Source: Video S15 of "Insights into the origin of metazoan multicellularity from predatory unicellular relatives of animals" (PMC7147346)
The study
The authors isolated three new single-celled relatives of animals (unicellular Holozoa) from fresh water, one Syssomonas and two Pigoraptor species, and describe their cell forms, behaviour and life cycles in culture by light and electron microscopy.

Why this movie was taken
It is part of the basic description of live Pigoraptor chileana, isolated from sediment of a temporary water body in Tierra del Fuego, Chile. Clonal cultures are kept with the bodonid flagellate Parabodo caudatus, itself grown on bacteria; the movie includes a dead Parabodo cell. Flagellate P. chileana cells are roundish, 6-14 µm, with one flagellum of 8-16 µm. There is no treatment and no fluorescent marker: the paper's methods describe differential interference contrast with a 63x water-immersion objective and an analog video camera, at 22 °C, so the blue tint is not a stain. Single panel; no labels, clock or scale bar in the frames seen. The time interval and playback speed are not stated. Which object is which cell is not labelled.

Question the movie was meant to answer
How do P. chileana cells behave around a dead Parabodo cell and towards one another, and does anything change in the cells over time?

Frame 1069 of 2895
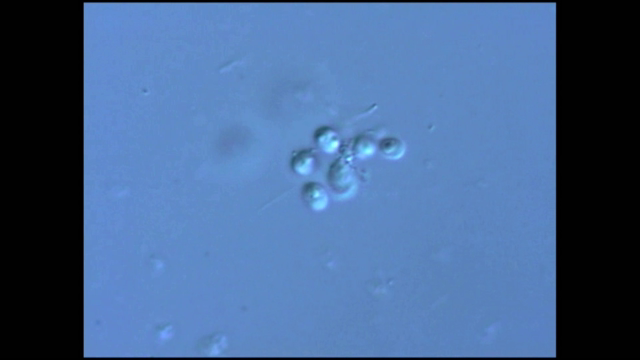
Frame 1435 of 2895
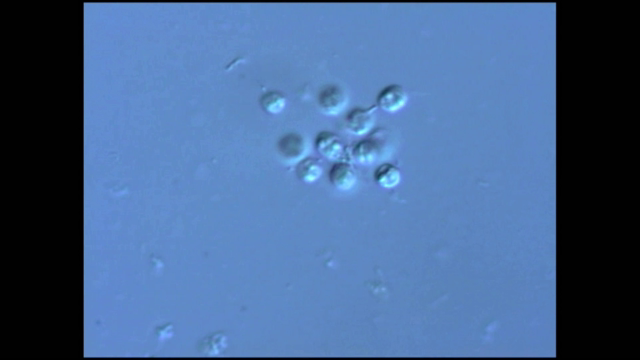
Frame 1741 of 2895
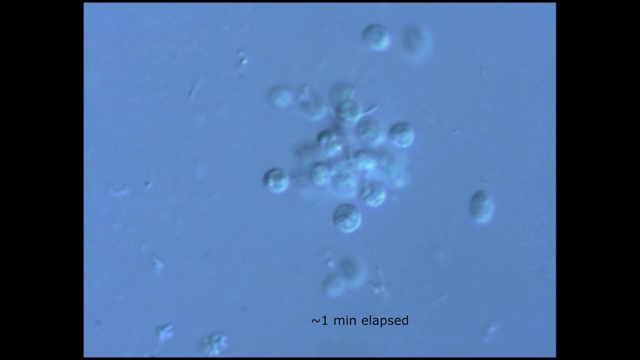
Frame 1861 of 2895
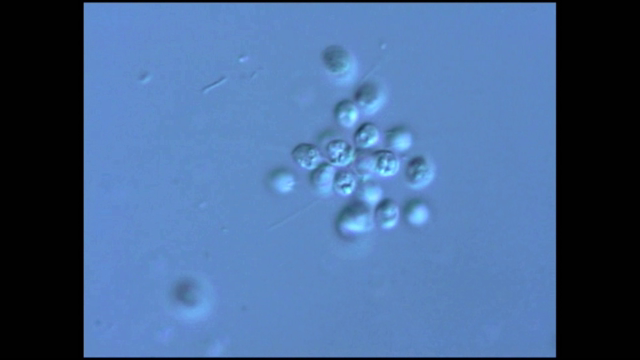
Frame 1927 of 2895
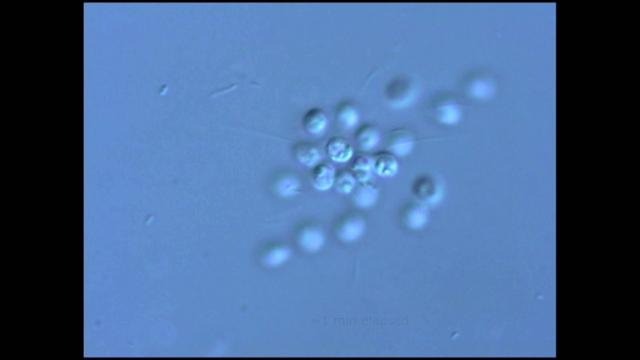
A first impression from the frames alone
Recruitment of Pigoraptor keeps rising after the corpse has dwindled to grains and a strand. Seen: the intact corpse (frames 1-337) has only a few cells around it. By 1069 it is a small heap of grains with about six cells, yet the group reaches about ten at 1435 and roughly sixteen to twenty at 1861-1927. Inference: a cue from corpse leakage alone should peak early. The late peak suggests that feeding neighbours add a signal, that broken remains leak more than an intact corpse, or that adhesion accumulates cells. Alternatives are simple diffusion and travel delay, or hidden remains under the stack. Skipped time prevents a rate comparison.

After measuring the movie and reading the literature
Predator crowd grows while dead prey is eaten
In one edited movie, single-celled predators kept gathering around one dead prey cell while part of it was still visible, and they left by the time only a bare strand remained; what drew them was not tested.

What draws the cells was not tested: there is no corpse-only or feeders-only control, no tracks and no leakage readout, and my corpse-area measure failed. What follows is one corpse in one edited movie.

Pigoraptor chileana gathers at a dead Parabodo, feeds and leaves. The first reader saw the group growing after the corpse had 'dwindled' and inferred that a corpse cue alone should peak early. The growth is real; the dwindling is overstated; the inference does not follow.

With fixed debris subtracted, cell-like objects rose from about 3 (frames 190-330) to 7 by 1069, 10-11 by 1690, 15 at 1810-1935 and 18 at 2030-2150, then fell to none. Passing cells are included. In the continuous stretch the count slope was 6.0 objects per 1000 frames before frame 1069 and 4.2 after, but contrast-covered area steepened from 5552 to 7230 pixels per 1000 frames. The two measures disagree, so I claim only that no clear acceleration was detected. The jump from about 10 to 15 spans a labelled one-minute cut, and another cut precedes the maximum.

The corpse is granular from the first frames. It looks like a strand at 741-931, when focus has moved to the substrate, and its grains return as focus rises. At 1591-1721 a granular mass of about 24 by 14 pixels sits between feeding cells, against about 25 across earlier (by eye). So it shrank by about half, in the first reader's favour, but food remained. At the peak the site is covered or out of focus. Later the cells leave a bare strand.

A head count accumulates arrivals minus departures, so a constant or slowly falling cue can still give a late maximum. Leakage opened by feeding, retention by adhesion and a feeder signal all remain possible.

Of three other movies opened, one (Video S14, P. vietnamica, one corpse) shows a similar rise and fall, with grains visible to about frame 1201 and hidden afterwards. Video S16 shows only dispersal to a strand; Video S11 has no labelled prey.

The paper already reports the behaviour and proposes attraction by feeding predators, pictured for Syssomonas in Fig. 2i and Fig. S1D. Fig. 11 shows a P. chileana aggregation only; Figs. 1 and 6 were not opened. In Capsaspora, migration to already attacked prey and density-dependent chemokinesis are documented. What remains as new is a rough count curve from one clip.

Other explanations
1) Signal from feeding neighbours (the paper's own hypothesis). Test needed: corpse alone against corpse plus feeders; cannot be run. For: cells gather beyond direct contact with the corpse; area slope steepens; corpse shrinks as the group grows. Against: count slope does not steepen (6.0 then 4.2). As a necessary contributor about 0.3.
2) Feeding opens the corpse and increases leakage. Test needed: leakage readout; cannot be run. For: granular mass is spread and drawn out between cells. Against: nothing measured. As a contributor about 0.35.
3) Retention by adhesion or filopodia at a constant encounter rate, no added attraction. Test needed: approach tracks and dwell times; not run (every fifth frame kept, cells leave focus, cuts). For: near-linear count; threads from clustered cells. Against: cells leave at the end, so retention is reversible. As a contributor about 0.4.
4) Focus, cuts and blurred stacks. Explains much of the corpse's apparent early vanishing (focus) and the 10.6 to 15.2 jump (cut), but not the roughly fourfold rise within the continuous part. About 0.05 for the whole rise, about 0.7 for most of the corpse mismatch. (Rivals overlap; probabilities do not sum to 1.)

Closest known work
Nearest: PMC7147346 (source; opened in passages): same behaviour, same proposed feeder signal; no counts or timing found. What is left as new is only a rough count curve for one movie.
PMC12422584 (opened in passages): Capsaspora migrates to schistosome sporocysts that already have Capsaspora attached and presumably leak; it is chemokinetic to prey proteins and lysates, and that response is cell-density dependent, possibly through soluble signals. Same idea, tested in a close holozoan; differs in species, crawling motility and prey.
PMC11822879 (opened in passages): Orciraptor scavenging; no joint recruitment result in the passages seen.
PMC13366479 (opened for keywords): hits were references only.
PMC7372224 (not opened; abstract): neutrophil swarms amplify damage signals; an analogy only.

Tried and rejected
Full-field texture area was dominated by background edges and title text; replaced by a fixed window with baseline subtraction. Corpse roughness area failed because adjacent cells saturate it. The first three-movie count returned no output; rerun with fewer frames. The scale-bar search found no bar rows, so sizes are in pixels. Conversion to cells per minute was dropped: no frame rate in the decoded folders or the Methods passage. Video S14 automated counts (8-9 at frames 385-513, 18 at 1921, 12 at 2305) include nearby non-feeding cells, no baseline was subtracted, and earlier values carry title text; trend only. Arrival and departure tracking was not run.

